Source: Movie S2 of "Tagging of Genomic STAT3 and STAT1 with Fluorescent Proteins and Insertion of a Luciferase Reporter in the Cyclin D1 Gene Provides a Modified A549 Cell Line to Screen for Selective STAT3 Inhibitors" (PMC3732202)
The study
The authors use zinc finger nucleases to insert fluorescent protein sequences into the STAT1 and STAT3 genes of A549 human lung carcinoma cells, so that the tagged proteins are made from their own loci, and test the line as a live reporter of STAT signalling.

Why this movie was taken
It tests how the two tagged proteins respond to two cytokines given one after the other. The cells are a single-cell clone expressing STAT1-GFP (C-terminal tag, green) and RFP-STAT3 (N-terminal tag, red). IFN-γ (100 ng/mL; printed "INF-γ" in the frames) is added first and IL-6 (100 ng/mL) 29 minutes later, without removal of IFN-γ being mentioned. Left: transmitted-light view (looks like DIC; not stated for this movie). Right: green and red merged, same field; overlap looks yellow or orange. Live imaging, 40x/1.3 oil objective. Printed clock: 0 h 00 m to 1 h 20 m, 59 frames; exact interval not stated. No scale bar seen in the frames checked.

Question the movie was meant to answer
Does the distribution of each tagged protein within the cells change after each cytokine addition, and if so, how and when?

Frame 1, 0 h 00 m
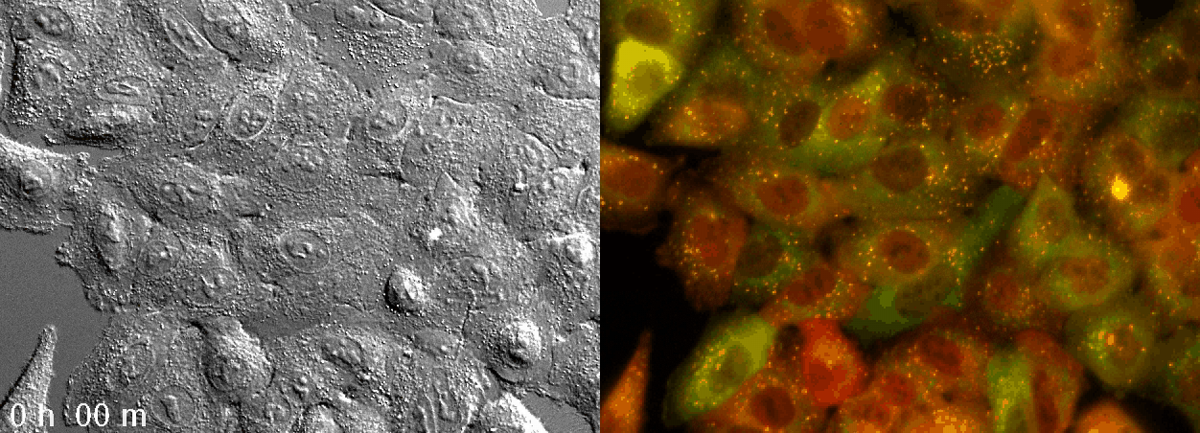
These A549 lung carcinoma cells, packed into a spread sheet with a free edge, carry two latent transcription factors made from their own genes, STAT1-GFP and RFP-STAT3. From other work, IFN-γ binding activates JAK1 and JAK2, which lead to phosphorylation of STAT1. IL-6 acts through gp130 and JAKs, mainly on STAT3. Phosphorylated STATs form parallel dimers that importins carry into the nucleus, where they bind DNA until phosphatases release them for export. Giving IFN-γ and then IL-6 asks whether each protein moves only to its own cytokine, and whether the first response alters the second.

The cells now look unstimulated. STAT1-GFP is mainly cytoplasmic, leaving nuclei depleted of it, whereas RFP-STAT3 occupies both compartments, so many nuclei are dominated by the STAT3 signal. That fits the known shuttling of unphosphorylated STAT3 and means a STAT3 response must be read as a rise above an existing nuclear pool. The balance of the two proteins differs widely between neighbours despite their clonal origin, probably through differences in expression. Perinuclear and cytoplasmic puncta emit in both channels; they may be autofluorescent lysosomes or lamellar bodies rather than STAT assemblies, so the diffuse signal is the safer readout.

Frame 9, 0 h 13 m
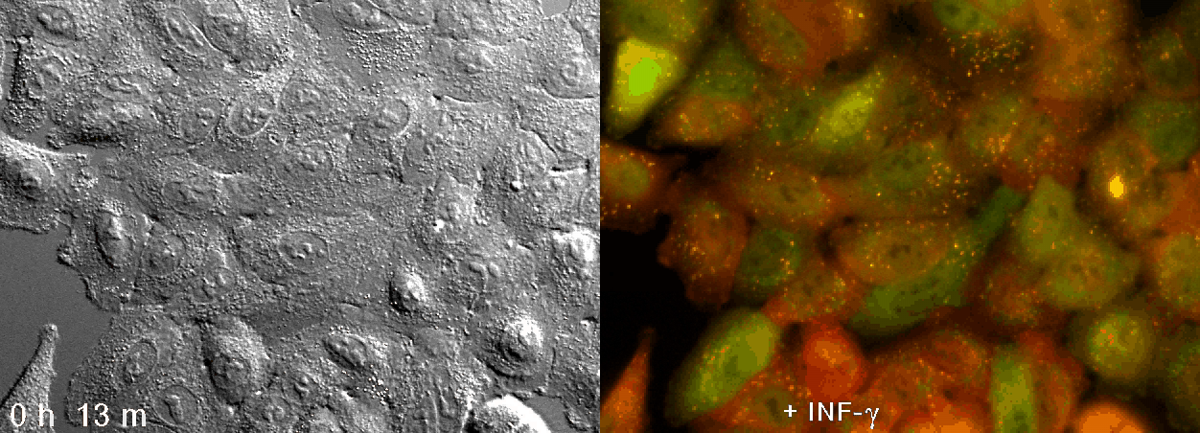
STAT1-GFP is moving from cytoplasm to nucleus in response to IFN-γ. Its label first shows at 5 min, when nuclei are still depleted of STAT1. That image, which still stands at 7 min, is blurred, and blur alone could account for most of the slight filling it shows. In sharper images the ratio of nuclear to cytoplasmic STAT1 climbs from about 0.7 at the start to nearly 0.9 at 9 min and close to 1 at 11 min. By 13 min about two fifths of the measured nuclei (12 of 31) hold clearly more STAT1 than the cytoplasm around them, with nucleoli left as darker spots. Puncta are sharp again while nuclear STAT1 rises, so defocus cannot explain the shift.

A change within minutes, with no gain in total STAT1 signal, points to existing protein rather than new synthesis. Receptor-bound JAKs are probably phosphorylating STAT1, whose dimers enter faster than they are exported and are retained on DNA. Cells differ in extent, and the STAT3-rich ones show little change, perhaps because their STAT1 signal is weak.

RFP-STAT3 shows no clear nuclear gain, although added STAT1 in the merge could hide a modest change. The puncta persist while diffuse STAT1 relocates, supporting their exclusion from the readout.

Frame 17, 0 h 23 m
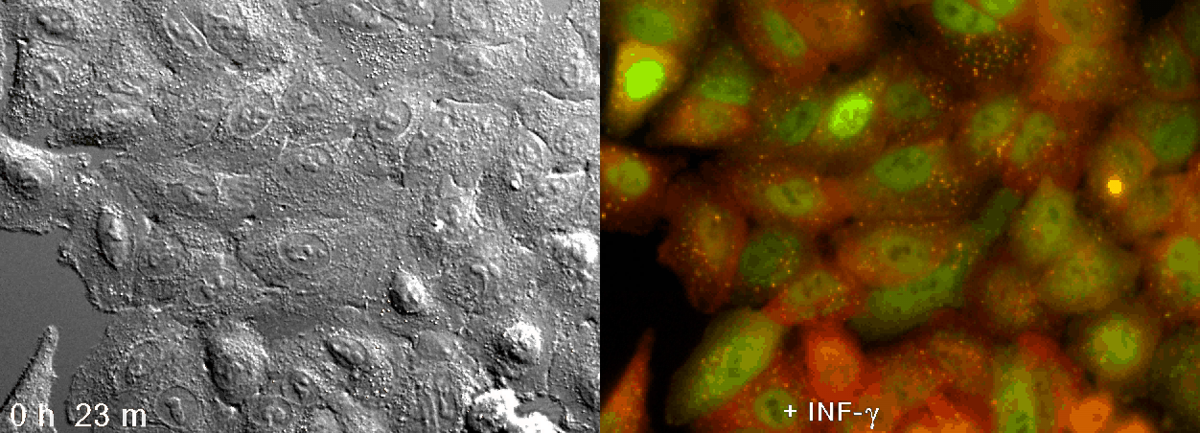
STAT1-GFP is still accumulating in nuclei under IFN-γ, now at the visible expense of the cytoplasm. From about 16 min nuclei stand out in cell after cell, and by 23 min nearly all measured nuclei exceed their cytoplasm, by about 1.4-fold on average. Cytoplasm away from the nuclei has lost roughly 30% of its STAT1 signal since the start while the field's total is unchanged. Paired gain and loss point to redistribution of existing STAT1. The build-up is gradual, with no clear plateau, so import and nuclear retention probably still outpace dephosphorylation and export. Nucleoli stay dark, as expected if STAT1 is held in the nucleoplasm, partly on chromatin.

Several STAT3-rich cells that seemed unresponsive at 13 min now show nuclear STAT1, so their response was weaker or harder to see rather than absent. A few STAT1-rich cells still keep much of it in the cytoplasm.

RFP-STAT3 shows no evident nuclear response: its ratio creeps from about 0.9 to just under 1, no more than a drift of similar size in untreated cells of a companion movie.

At a gap in the sheet, a rounded STAT3-rich cell constricts from about 21 min and is nearly two by 23 min, most likely dividing. STAT3 stays spread through it, as expected when there is no nucleus to enter.

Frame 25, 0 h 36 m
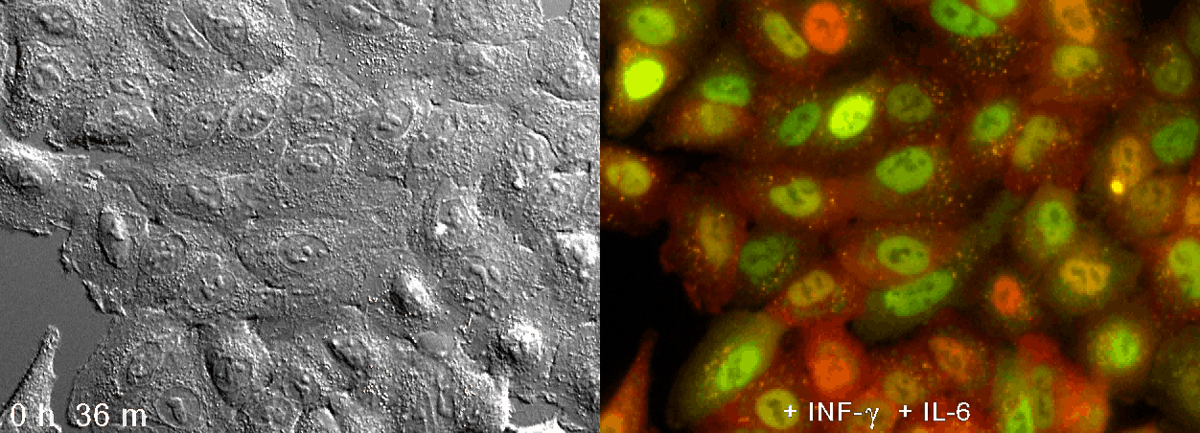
RFP-STAT3 is now entering nuclei in response to IL-6, much faster than STAT1 moved under IFN-γ. At 28 min, the last fluorescence image before IL-6 (it still stands at 32 min), STAT3 is about evenly spread. In the first image with the IL-6 label, at 33 min, STAT3-dominated nuclei begin to emerge, and by 36 min several stand out strongly, with a typical nuclear to cytoplasmic ratio of 1.2–1.3. The 33 min image is blurred, but contrast is stronger in the sharp 36 min one, so defocus is not the cause. gp130-bound JAKs are probably phosphorylating existing STAT3, building on its prior nuclear pool. In HeLa and Hep3B cells cytokine did not change STAT3 import or export rates [PMC3098288], so what tips the balance, perhaps nuclear retention, is not settled. The lack of a clear STAT3 response to IFN-γ alone supports cytokine selectivity.

STAT1-GFP continues into nuclei, gradually to 28 min, then with a step in contrast between 28 and 36 min as the cytoplasm loses more of it. IL-6 can also activate STAT1 and form STAT1–STAT3 heterodimers, but continuing IFN-γ may contribute. In a companion movie IL-6 given first left STAT1 mainly cytoplasmic, so IL-6 alone is not enough. Many nuclei now hold both proteins, in proportions that still differ between neighbours.

The dividing cell's daughters are joined only by a thin bridge at 28 min and then respread. By 36 min the one fully in view has STAT1 concentrated at its centre.

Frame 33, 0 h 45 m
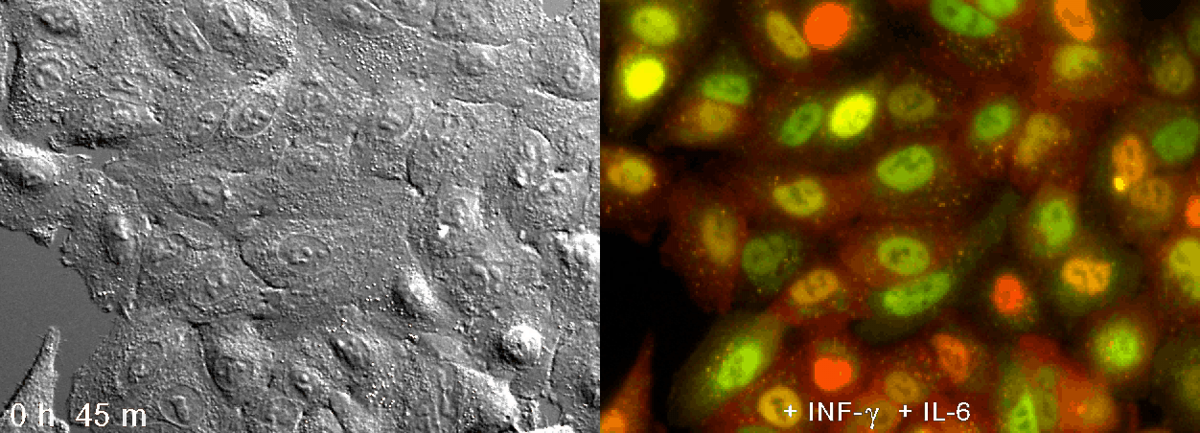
RFP-STAT3 is still building up in nuclei, now roughly 12–15 min after IL-6, drawing down the cytoplasmic pool. The rise is progressive: the typical nuclear to cytoplasmic ratio goes from about 1.3 at 38 min to nearly 1.5 at 45 min, and cytoplasm away from the nuclei dims, most clearly around the STAT3-rich nuclei. Paired gain and loss again indicate relocation of existing protein, with nuclear entry and retention probably still exceeding dephosphorylation and export. So the faster STAT3 response noted at 36 min applies to its onset; the accumulation was not complete then.

Some nuclei already loaded with STAT1 shift toward a more mixed signal, so prior IFN-γ signalling does not block STAT3 entry. Whether the two proteins pair there as heterodimers cannot be told from overlap. Nuclear STAT1-GFP rises only a few percent more from 36 to 45 min, perhaps nearing a balance of entry and exit. Other nuclei stay STAT1-dominated, probably because those cells contain little tagged STAT3. Nucleoli remain darker in many nuclei.

The respreading daughter cell now has a distinct nucleus holding both STATs, so it regained its response soon after division.

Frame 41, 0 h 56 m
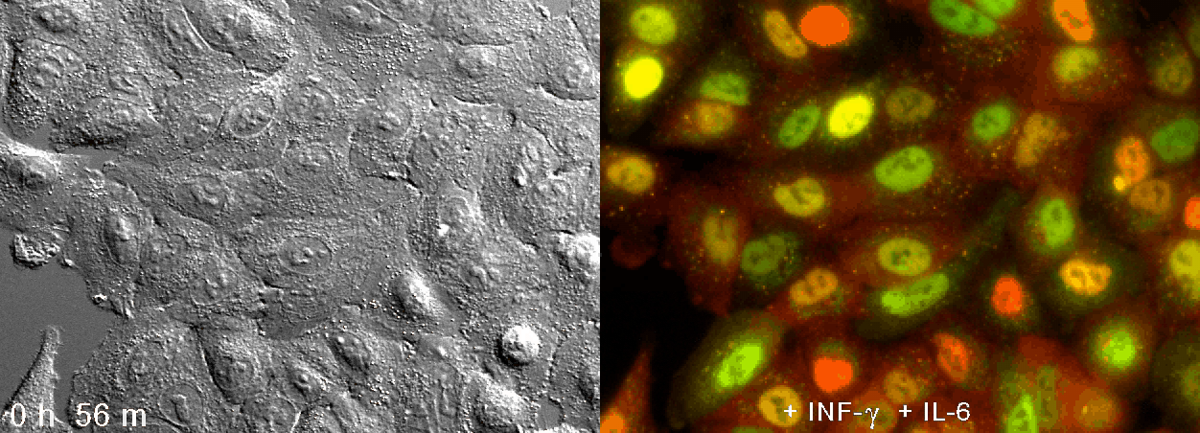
Both STATs are settling toward a plateau in the nuclei, with IFN-γ and IL-6 presumably still acting. From 45 min STAT1-rich, STAT3-rich and mixed nuclei keep their own balance. Nuclear STAT3 and STAT1 gain only about 5% more and the cytoplasm loses a similar share, mostly before about 53 min. The STAT3 rise seen up to 45 min has therefore slowed sharply. The brightest STAT3 nuclei are saturated in the display, but unsaturated ones slow in the same way.

RFP-STAT3 remains visible in much of the cytoplasm, so the pool has not simply run out. In other work, nuclear STATs are continually dephosphorylated and exported, then reactivated at receptors; such cycling could hold this distribution steady, though static levels cannot show it. Neither protein visibly returns to the cytoplasm, so any negative feedback, such as SOCS3, has not yet reversed the response.

At the sheet's free edge, a small ruffled protrusion present at 45 min enlarges and carries weak RFP-STAT3 signal, strongest along its rim. By 56 min the neighbouring edge cell forms smaller ones. They are probably ruffles or blebs containing cytosol. Untreated edge cells in a companion movie make similar ones, so no cytokine is needed.

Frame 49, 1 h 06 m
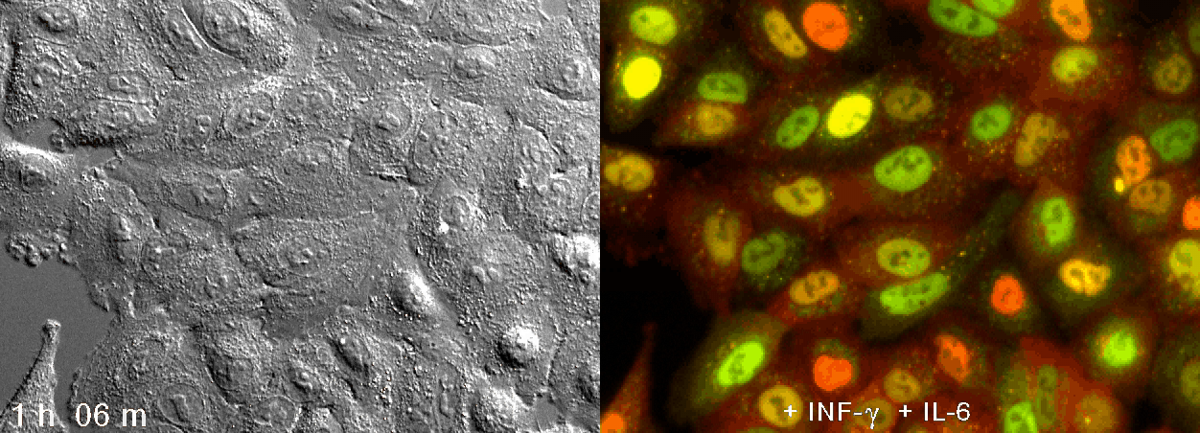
Both STATs hold their nuclear distribution through 66 min, so the near-plateau seen at 56 min has lasted another ten minutes, now more than half an hour into IL-6. STAT1-rich, STAT3-rich and mixed nuclei keep their own proportions with nucleoli still dark, and no cell shows a paired nuclear loss and cytoplasmic gain; the sharper nuclear outlines at 66 min go with sharper puncta, so focus explains them. Activation at receptors probably still balances dephosphorylation and export. In other work, SOCS3 induced by STAT3 binds the activated IL-6 receptor and dampens its signalling [PMC3599299], so feedback may be building, but it has not visibly emptied the nuclei.

At the sheet's free edge, the protrusion that had been enlarging reverses. From about 60 min it folds back along the cell margin, and by 64–66 min it is a row of small lobes with only faint RFP-STAT3 signal. The smaller ones on the neighbouring edge cell also subside. Retraction of a ruffle would fit, and the same cycle in untreated cells of a companion movie argues against a cytokine response.

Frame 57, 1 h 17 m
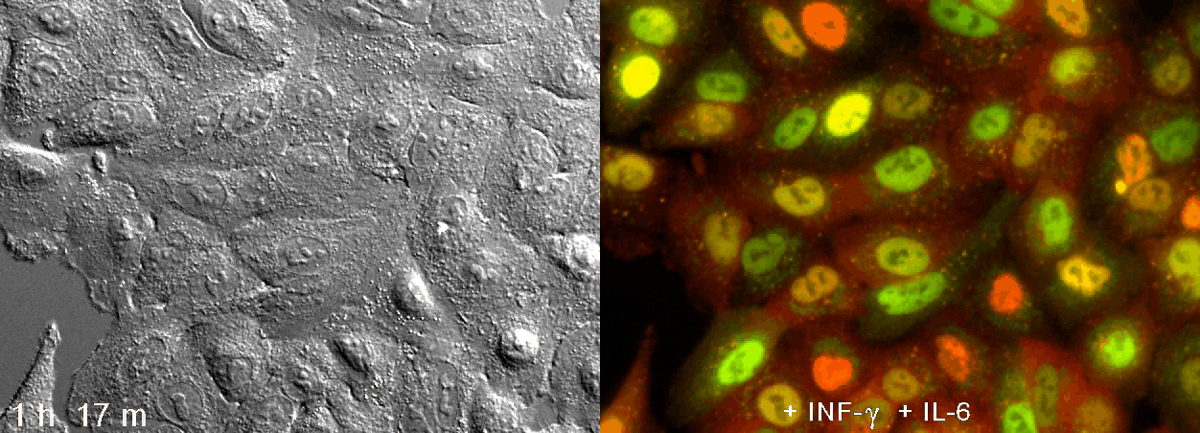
Both STATs are still retained in the nuclei at 77 min, more than 40 min after IL-6, so neither response has visibly ended. STAT1-rich, STAT3-rich and mixed nuclei keep their own balance, and typical nuclear levels of both proteins stay within about 2% of those in the preceding interval. No cell shows paired nuclear loss and cytoplasmic gain for either protein. Continued receptor and JAK activity probably keeps replacing STATs that nuclear phosphatases release for export; TC45 is the main one for STAT1, and it can act only on STAT1 that has left DNA [PMC3898874]. Slow dissociation from DNA could therefore also contribute. Any SOCS feedback is still too weak or too late to empty the nuclei. The added STAT3 response has also not displaced STAT1, so the nuclei accommodate both.

At the sheet's free edge, the row of lobes flattens into a ragged, ruffled cell margin, and a small knob with faint RFP-STAT3 signal appears beside the bright process above it from about 70 min. This is probably ordinary edge remodelling, since cells inside the sheet keep their shape.

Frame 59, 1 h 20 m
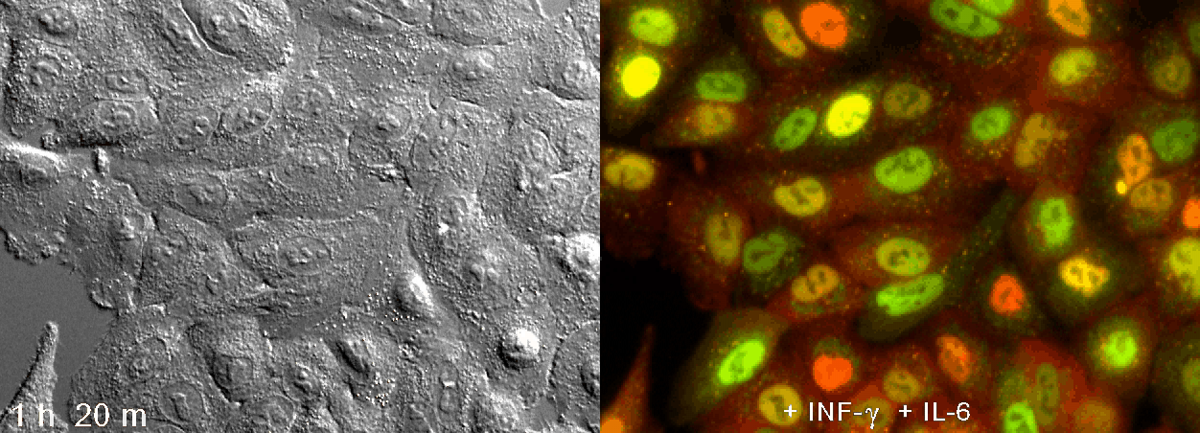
Both STATs remain concentrated in the nuclei when the recording ends at 80 min, about 47 min after the IL-6 label first appears. STAT1-rich, STAT3-rich and mixed nuclei keep their balance, nucleoli stay dark, and neither protein visibly returns to the cytoplasm. Receptor-driven reactivation probably still offsets dephosphorylation and export, so the movie captures onset and a sustained phase but no shutdown.

Overall, STAT1-GFP moved under IFN-γ alone, drawing level with the cytoplasm at about 11–13 min and still rising at 28 min. RFP-STAT3 gained clearly only once IL-6 was present and within minutes. That supports cytokine selectivity and shows that earlier IFN-γ signalling does not block STAT3 entry. In the companion movie with the order reversed, IL-6 alone concentrated STAT3 but left STAT1 mainly cytoplasmic until IFN-γ was added, so the selectivity does not depend on order. This movie still cannot separate IL-6 from continuing IFN-γ as the cause of the later STAT1 gain, and location alone does not show phosphorylation or DNA binding.

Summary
These A549 cells hold two latent transcription factors, STAT1-GFP and RFP-STAT3, made from their own loci. In other work, cytokine receptors activate JAKs, phosphorylated STATs dimerise and accumulate in nuclei, and phosphatases release them for export. At 0 min STAT1 is mainly cytoplasmic, while STAT3 occupies both compartments. After the IFN-γ label appears (5 min), nuclear STAT1 draws level with the cytoplasm at about 11–13 min, clearly exceeds it in most cells by 16 min and keeps accumulating to 28 min, as the cytoplasm loses it. STAT3 shows no clear nuclear response until IL-6. From 33 min, the first image with the IL-6 label, STAT3 enters nuclei abruptly, builds strongly to about 45 min and slows by about 53 min, while STAT1 contrast also steps up. From about 56 to 80 min both stay nuclear at a plateau, outside the nucleoli, presumably because reactivation and retention balance export. Paired nuclear gain and cytoplasmic loss, with total STAT1 signal unchanged, indicate relocation of existing protein. No shutdown is seen. One rounded cell divides at about 21–28 min, and its daughter soon holds both STATs in its new nucleus.

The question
Yes, both distributions change, each with its own timing. STAT1-GFP moves into nuclei under IFN-γ alone, gradually (compare 0, 13 and 28 min). RFP-STAT3 concentrates in nuclei only after IL-6, within minutes (compare 28, 36 and 45 min). Both remain nuclear at 66 and 80 min.

The movie answers clearly for the main response to each cytokine. The companion movies help with order: IL-6 given first moves STAT3 but leaves STAT1 mainly cytoplasmic until IFN-γ arrives, and about 40 min of imaging without cytokine moves neither much. Three limits remain. A STAT3 rise of about a tenth under IFN-γ cannot be told from drift or overlap in the merge. The later STAT1 step cannot be assigned to IL-6 or continuing IFN-γ. Addition times are known only to within a few minutes, because the fluorescence view changes only every second frame and each cytokine was added during a gap.

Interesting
1. Nuclear STAT1 contrast steps up between 28 and 36 min, around IL-6 addition, then nearly levels. IL-6 alone hardly moves STAT1 in the companion movie, which fits work showing that STAT2 keeps IL-6-activated STAT1 out of nuclei [PMC5079630]. So the step may need IFN-γ already acting, or may be IFN-γ alone. Confidence is moderate for the step and low for its cause. Test with IFN-γ-only movies including a mock addition, and with STAT2 or STAT3 knockdown.

2. Cells of one clone differ widely in STAT1:STAT3 balance, and their nuclei keep these differences from 45 through 80 min. Expression level may set which STAT dominates a cell's response, perhaps biasing its target genes. I am confident of the variation, but not of its consequence. Test by tracking lineages, quantifying both proteins and measuring target transcripts in the same cells.

3. STAT3's onset is faster than STAT1's, yet some STAT3 stays cytoplasmic at plateau. Priming by IFN-γ is not needed: STAT3 is also the faster one in the companion movies where IL-6 comes first or both cytokines are added together. Receptor kinetics, STAT3's existing nuclear pool or STAT2 holding STAT1 back could explain the difference; limited activation or rapid cycling could explain the remainder. Confidence is high for the difference and low for its cause. Test by photobleaching nuclei, removing STAT2, and adding a JAK inhibitor at plateau.

